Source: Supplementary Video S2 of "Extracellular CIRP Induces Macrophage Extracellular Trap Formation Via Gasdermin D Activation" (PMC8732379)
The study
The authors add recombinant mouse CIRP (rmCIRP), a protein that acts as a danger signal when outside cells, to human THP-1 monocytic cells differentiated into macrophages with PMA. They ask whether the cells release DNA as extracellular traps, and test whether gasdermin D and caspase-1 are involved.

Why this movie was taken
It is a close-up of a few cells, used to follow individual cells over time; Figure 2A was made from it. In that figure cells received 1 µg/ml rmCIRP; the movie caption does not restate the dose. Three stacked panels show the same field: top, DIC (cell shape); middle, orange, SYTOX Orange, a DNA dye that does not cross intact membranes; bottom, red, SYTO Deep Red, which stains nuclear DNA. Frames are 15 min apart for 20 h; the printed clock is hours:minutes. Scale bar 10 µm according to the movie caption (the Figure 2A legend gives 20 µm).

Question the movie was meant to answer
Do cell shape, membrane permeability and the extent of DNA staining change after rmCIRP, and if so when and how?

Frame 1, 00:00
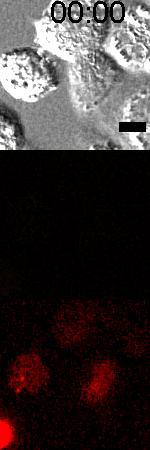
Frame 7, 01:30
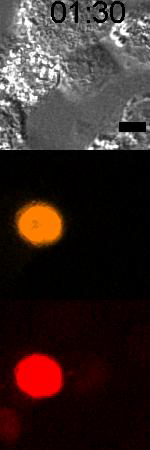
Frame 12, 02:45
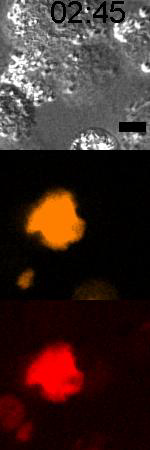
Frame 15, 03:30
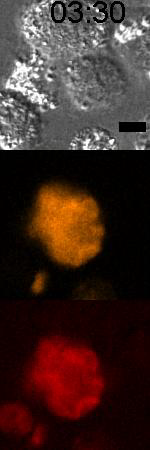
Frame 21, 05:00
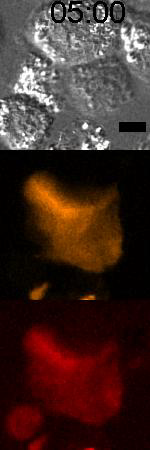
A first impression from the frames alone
The nucleus contracts, sharpens and leaves the cell body as a unit before its chromatin bursts. Seen: after SYTOX entry at 01:30 the DNA disc gets smaller and sharper-edged by 02:15 and lies to one side of the granular body. It then becomes angular at 02:30 and lobed at 02:45. The sequence is permeabilization, contraction, displacement, then expansion. Known: standard accounts of trap formation stress chromatin swelling inside the cell before release. Inference: here the nucleus may be expelled or dragged out nearly whole and burst outside or at the edge of the corpse. Collapse of the cytoskeleton, squeezing by the contracting remnant, or traction by the adjoining macrophage could move it. Saturation and a focus change could exaggerate the shrinkage.

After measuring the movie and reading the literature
Dying cell's nucleus shrinks, shifts, then bursts
In one leaky, dying macrophage the nucleus shrank slightly and shifted about 5 micrometres before its DNA spread, but cell granules still lay beside it in every frame before the burst, so there is no good sign that it left the cell body first.

The decisive test for exit, a membrane marker with z-stacks, does not exist here, and there is one cell. The first reader saw its nucleus get smaller and sharper after SYTOX entry, move aside, and burst, and proposed that it left the cell body nearly whole.

The contraction is real but exaggerated. SYTOX area falls from 1470 to 1000 px between 01:30 and 02:15, then doubles by 02:45; Deep Red agrees. More than half the disc is saturated, and the first frame has a softer edge. At matched edge sharpness the loss is about 15%. The nuclear rim in DIC shrinks by about 2 px in radius. Nuclear volume is unknown.

The shift is real: 14 px, about 5 µm, mostly within one 15-min step, with little field drift. In the wide-field movie 16 of 37 tracked nuclei also moved at least 5 µm in 45 min, with noisy segmentation. Movement of dying nuclei is thus probably common, not a special event.

The exit is not supported. In 5 of 5 frames before the burst, texture just beyond the nucleus's outer edge is stronger than farther out and stronger than the neighbour's own texture, in both median and upper range. Several measurements point the other way: outer granules are sparser than inner ones, the upper border is not clearly granular, overlap with the dense granule mask falls from 0.86 to 0.44, and a strict texture criterion ends at or before the nuclear edge in frames 8-11. The nucleus is therefore at the edge of the corpse, bordered by scattered granules. A nucleus carrying granules out with it is not excluded. Once the chromatin expands, in frames 12-13, it passes most granules on that side.

The source paper already reports the central event. It describes swelling followed by mild shrinkage before trap release, shows this cell in Figure 2A, and plots the dip in 3 of 3 cells in Figures 2B and S1A. Figure 4A shows one fixed cell with DNA offset from its MPO-rich body, after release. Pyroptotic macrophage nuclei are independently known to round and condense at SYTOX entry, and an off-centre nucleus predicts the rupture side in neutrophils.

What remains is the shift. Spreading of the corpse fits its direction and size; pulling by the neighbour could not be tested because granule matching was too weak. I rate this a contraction already in the paper, with an unsupported exit claim.

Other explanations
1. Shrinkage only saturation, halo or focus: true for part of frames 7-8, but area falls 15% at equal edge sharpness. About 12% as the whole explanation.
2. Nucleus expelled whole before bursting: needs a membrane marker. Predicts a granule-free outer border; corpse-like texture is present there in 5 of 5 frames, but sparse, and scattered granules could be dragged along with an extruded nucleus. About 8%.
3. Traction by the neighbour: direction fits; block matching too weak to decide (0.25-0.55 in frames 7-9). About 10% as a contributor. Comparing isolated with touching cells was not possible at the Video 1 resolution.
4. Stage drift: under 1 px per frame, unlikely.
5. Change of height of nucleus or corpse: cannot be separated in one plane.
The percentages are judgements and overlap.

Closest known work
Nearest: PMC8732379 (source, opened): same cell, contraction reported and plotted; lateral shift not described in what I read.
Nearest independent: PMC6294780 (opened by passages): mouse pyroptotic macrophage nuclei round and condense around SYTOX entry. Same contraction; no chromatin burst in the passages read.
PMC6138659 (opened by passages): in NETosis nuclear position varies and an off-centre nucleus predicts the rupture side; neutrophils, swelling inside the cell.
PMC10042736 (opened by passages): tumour cells condense, then decondense in Padi4-dependent 'nuclear expulsion'; different cell and trigger.
PMC9301467 (opened by passages): eosinophil ETosis with rounding and decondensation; no contraction in the passages read.
PMC7132277: not available.
Left as new: at most the shift of the nucleus after permeabilization.

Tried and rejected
DIC block matching to separate nuclear from corpse motion: correlations too low in frames 7-9. First Video 1 tracker failed where the merge was white-saturated and was replaced. Bottom dying cell is cut by the frame edge. Pre-entry nuclear position could be segmented only to frame 4. My earlier statement that granules remain along the far DNA border in frames 12-13 is withdrawn: the ring test finds little there.

